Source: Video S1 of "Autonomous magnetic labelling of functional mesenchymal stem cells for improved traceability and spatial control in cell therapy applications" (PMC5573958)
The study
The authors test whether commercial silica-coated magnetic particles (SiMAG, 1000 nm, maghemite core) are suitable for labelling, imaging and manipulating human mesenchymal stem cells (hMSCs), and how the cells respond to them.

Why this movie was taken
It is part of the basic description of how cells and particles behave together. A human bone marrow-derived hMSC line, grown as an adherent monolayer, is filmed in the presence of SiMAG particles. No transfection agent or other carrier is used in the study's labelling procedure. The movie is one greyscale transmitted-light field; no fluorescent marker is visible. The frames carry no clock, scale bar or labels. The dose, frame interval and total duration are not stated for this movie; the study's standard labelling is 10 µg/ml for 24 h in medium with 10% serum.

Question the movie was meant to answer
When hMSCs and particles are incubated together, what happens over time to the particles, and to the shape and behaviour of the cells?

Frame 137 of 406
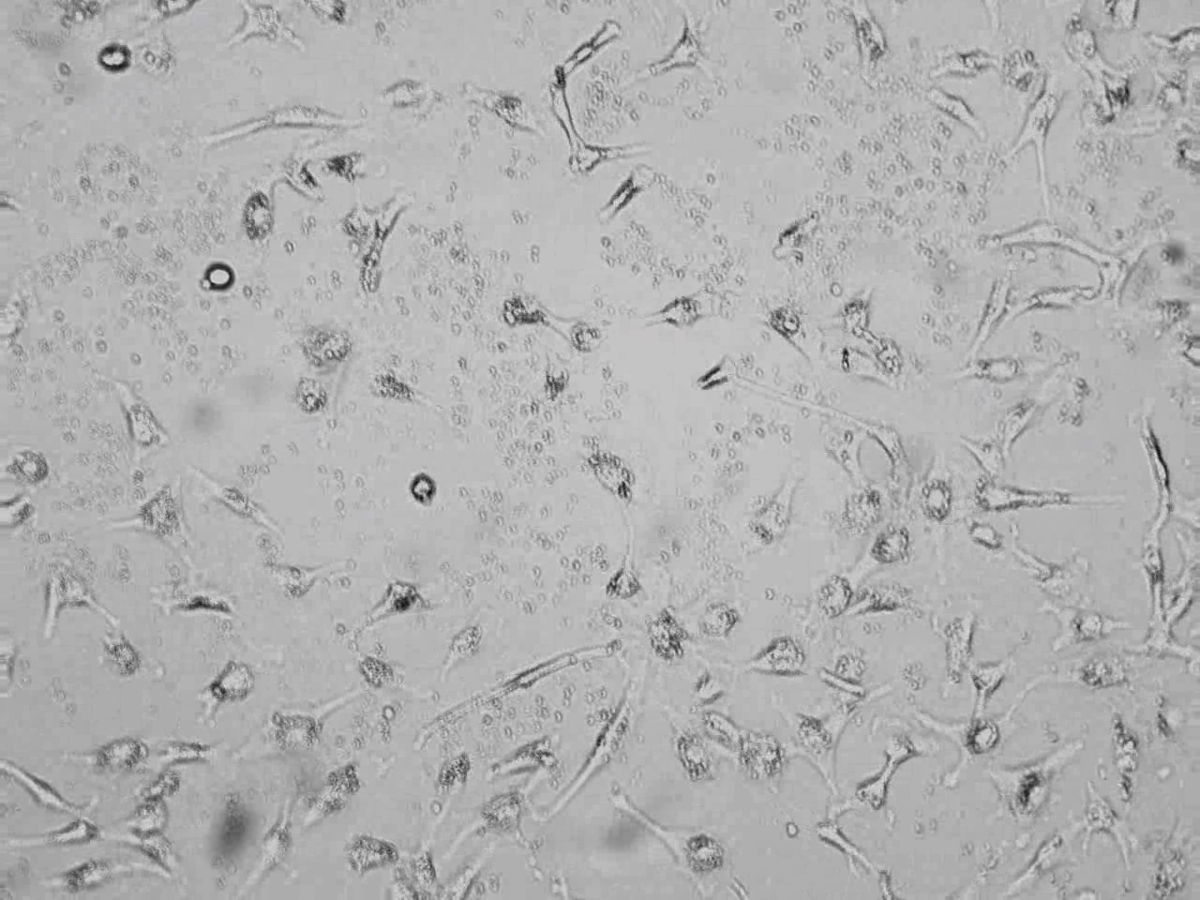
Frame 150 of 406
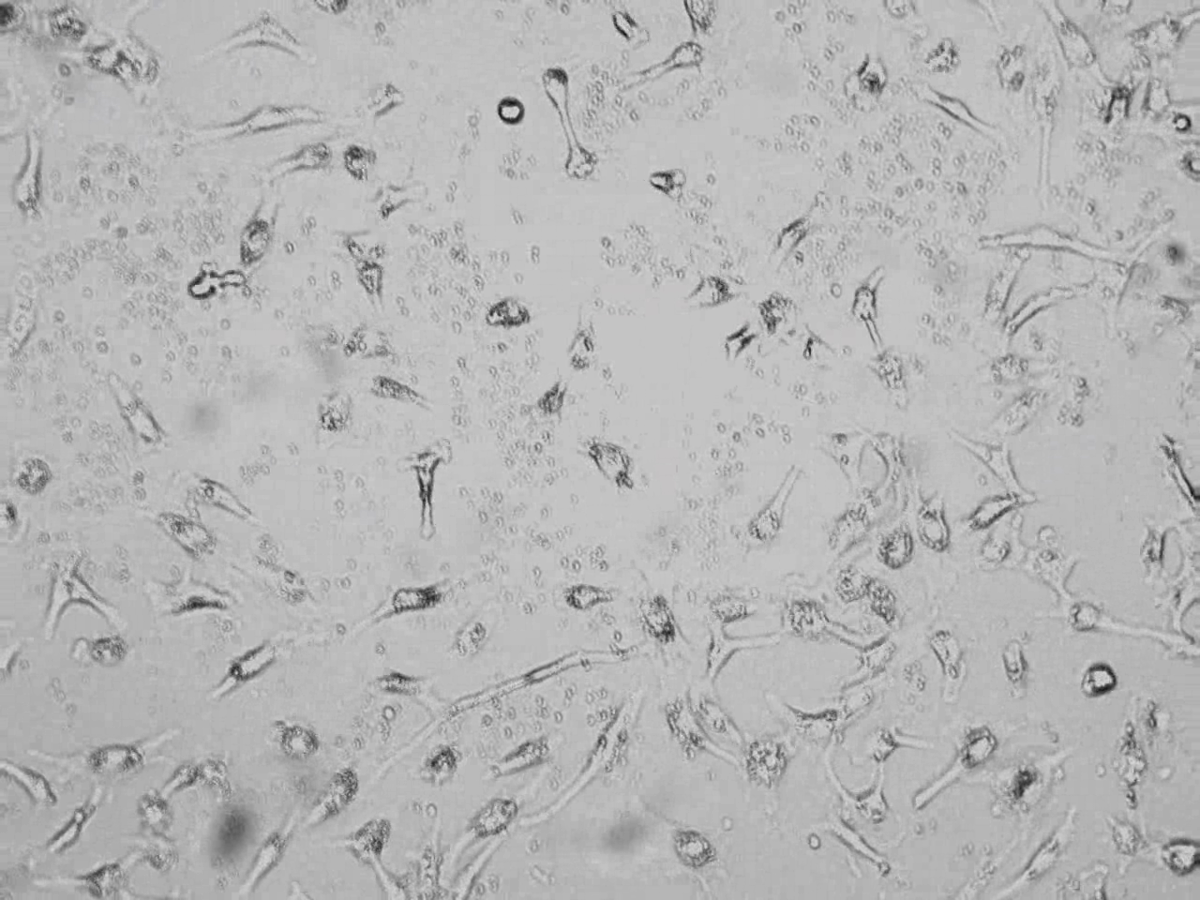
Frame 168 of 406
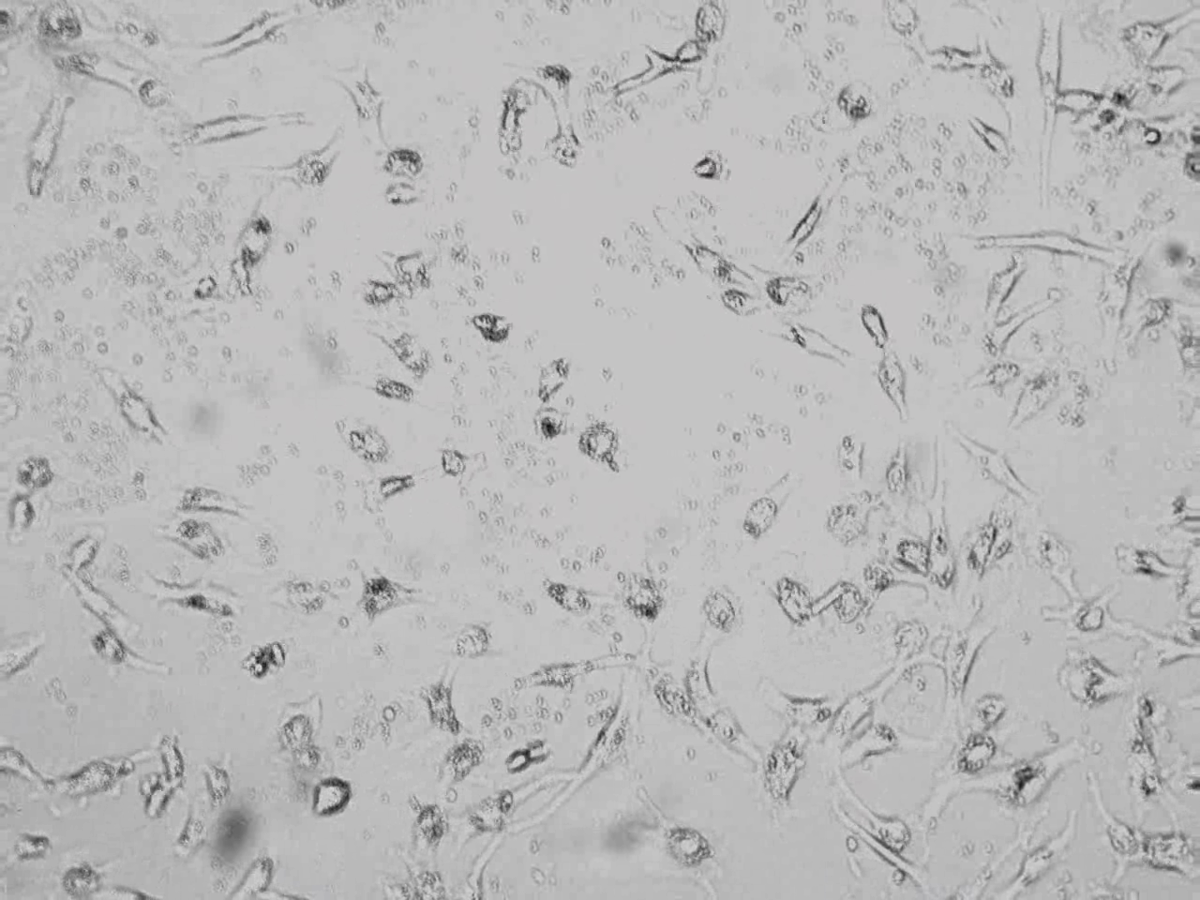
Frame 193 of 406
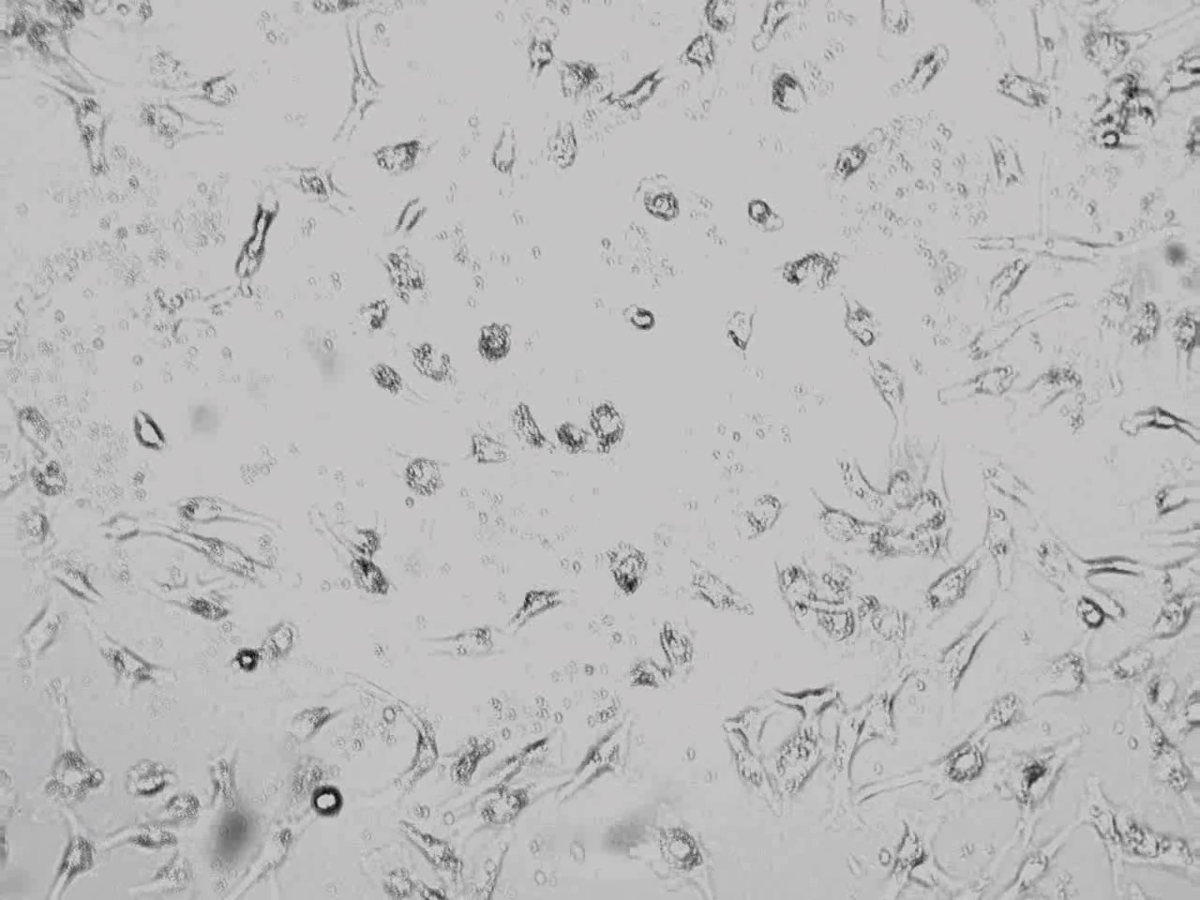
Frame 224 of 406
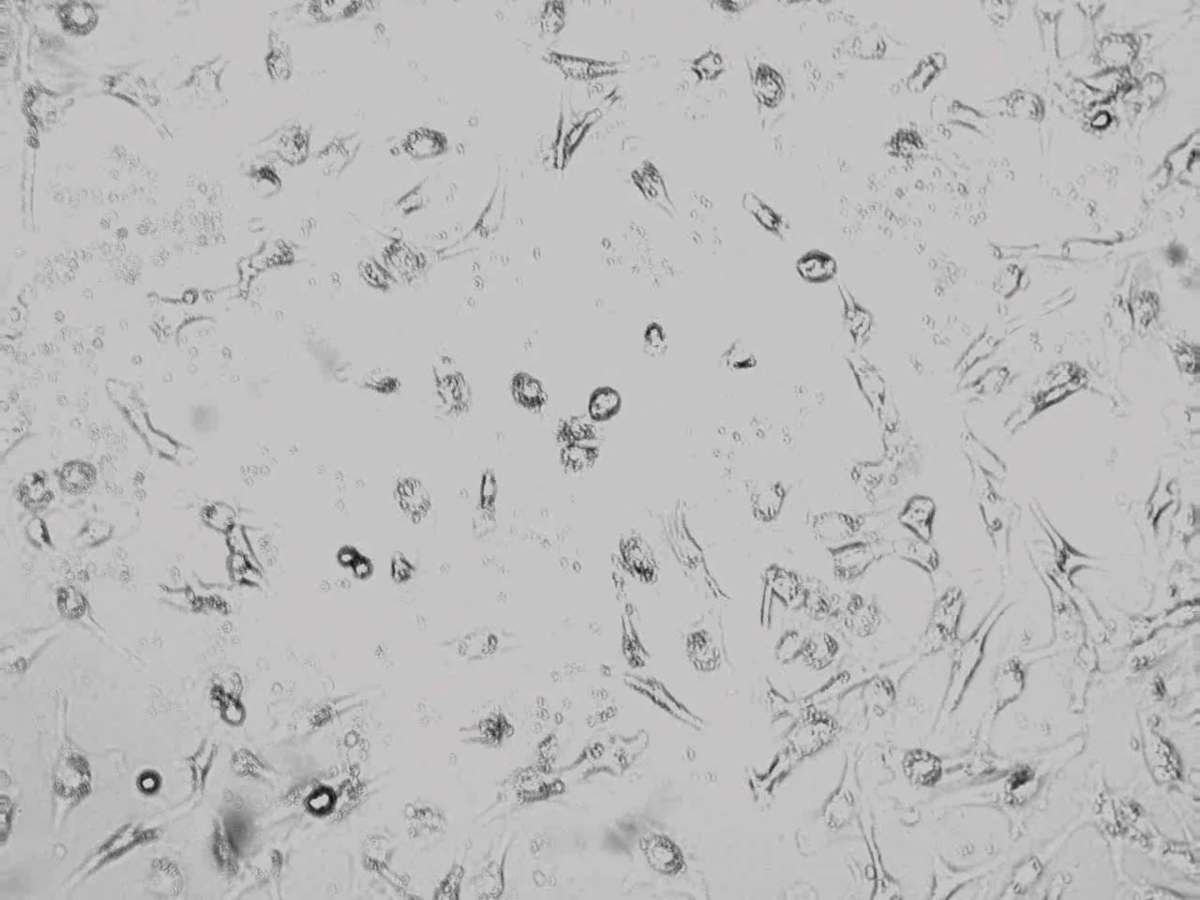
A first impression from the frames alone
Loaded cells lose their bumpy outline when they round for mitosis and leave no obvious ring of particles behind: a natural test of internalisation. Seen: granule-studded cells become spheres with smooth, continuous outlines (frames 137, 220, 301, 348). The ground they retracted from shows no obvious ring of newly dropped particles, and some later daughters are granular again. Inference: if most of the load were stuck to the outer membrane, rounding should leave beads on the rim or on retraction fibres, so this favours a mostly internal load. The notes call the internal-versus-surface question unresolvable from transmitted light, and mitosis may partly resolve it. Alternative: the bright, lens-like edge of a sphere hides surface beads, or beads collect on the top or underside.

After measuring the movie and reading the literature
Smooth dividing cells only weakly suggest internal particles
Some particle-laden stem cells look smooth when they round up to divide, which argues against a thick coat of particles around their edge, but a few attached particles, or particles on the top or underside, would be missed in this movie.

The deciding test, a membrane dye, quencher or unlabelled control, does not exist for this movie. What follows is what transmitted light allows.

The first reader noticed that stem cells studded with particles turn smooth when they round to divide and drop no ring of particles, and took this to favour an internal load. The four divisions are real. Smoothness is less general than claimed: 12 of 32 hand-checked rounded cells, and one of the four named, fall below a strict limit. Two named cells are just above it and the fourth is a teardrop, not a sphere. Some failures are only touching cells or bad fits, so 12 is a minimum.

Would attached beads have shown? I placed images of real ground beads onto nine clean spheres. One bead near the rim was caught in 34% of trials, five in 84% and eight in 96%. Eight beads placed well inside the outline, as if on the top or underside, were caught in 21%. A smooth outline therefore does argue against a heavy coat around the rim. It does not exclude a few beads or a load above or below. Early, lightly loaded cells can be equally smooth, and one early cell takes a visible attached body into its dark rim and hides it.

Some events run against the clean picture. By eye, 5 of 32 cells carry a body on the rim, at least one being debris. In the lower-centre example a pale ring leaves the rounding cell and stays on the ground (frames 298-305). Vacated ground was cleaner than its surroundings in 9 of 14 divisions and dirtier in 5, two clearly, and the measure missed that pale ring. The late background is locked at grey 196, so faint deposits could be lost.

Granules are visible within the outline of 4 of 32 rounded cells. That fits an internal load, but projection leaves the upper surface open.

The source paper answers the question by other means: electron microscopy puts particles in vesicles near the nucleus (Figure 1D), and label falls faster in dividing than in arrested cells (Figure 2A). Later work co-localises SiMAG with hMSC lysosomes, and quantum-dot loads have been followed through stem-cell division.

Verdict: an ordinary rounding effect that partly supports an internal load by excluding a heavy rim coat in the smooth cells, and no more. Location inside the membrane is untested here. Next step: fluorescent particles with an impermeant quencher in rounded cells.

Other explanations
1. First reader's strong form, that smooth rims and clean ground show a mostly internal load: direction supported by the 5-8 bead test for the smooth cells only, but not for top/underside, and only 10/25 later cells (1 of the 4 named) pass. The conclusion is probably true (about 90%, on TEM); that this movie shows it, about 10%.
2. A substantial surface load hidden on top or underside: not excluded by the movie (21% flagged with eight beads); disfavoured by TEM vesicles and perinuclear fluorescence. About 8%.
3. Load shed at rounding and lost to view: background locked at grey 196 from about fr 200 (39-47% of pixels at exactly that value; at fr 6 the mode, 157, holds 6%), consistent with clipping plus compression, so pale deposits are weakened; dark ground rings stay visible and vacated ground is cleaner in 9/14. About 4%. The pale ring at fr 298 is more likely debris or a bleb (inference).
4. Focus drift: unlikely, neighbouring interphase cells stay granular in the same frames.

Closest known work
Nearest: PMC5573958 (source, opened in part): internal load by TEM and loss of label with division; does not use mitotic shape.
PMC6350623 (opened, keyword passages): SiMAG in hMSCs endocytosed and co-localised with lysosomes; same particle and cell type, cells grown confluent to limit division.
PMC3742022 (opened, keyword passages): time-lapse of quantum-dot-labelled rat pancreatic stem cells, passed equally or unequally to daughters; fluorescent nanocrystals, no surface/internal test.
PMC9106588, PMC8909281 (abstract only): adhesion loss and retraction fibres at mitotic entry; lysosomes in mitosis.
Left as new: only the idea of reading mitotic rounding as an internalisation test, not found in 8 searches of open-access titles and abstracts, and here shown to be weak.

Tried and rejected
My first reading, that smoothness carries almost no weight, was narrowed: with five or more beads on the rim the measure catches 84-96%. First detection run gave no output, redone. Automatic early/late comparison (p=0.47) rejected: detections include interphase cells and fixed dirt. Early/late medians in a check (1.69 v 0.92 px) not used as a load effect: 7 early cells, several with attached bodies or a failed fit. Ground texture kept as weak evidence only. Interphase rim-bump counts not attempted because beads overlap. Cells that stay round very long, e.g. (638,559) fr 275-361, not counted. Cannot be run here: membrane dye, quencher, unlabelled control.

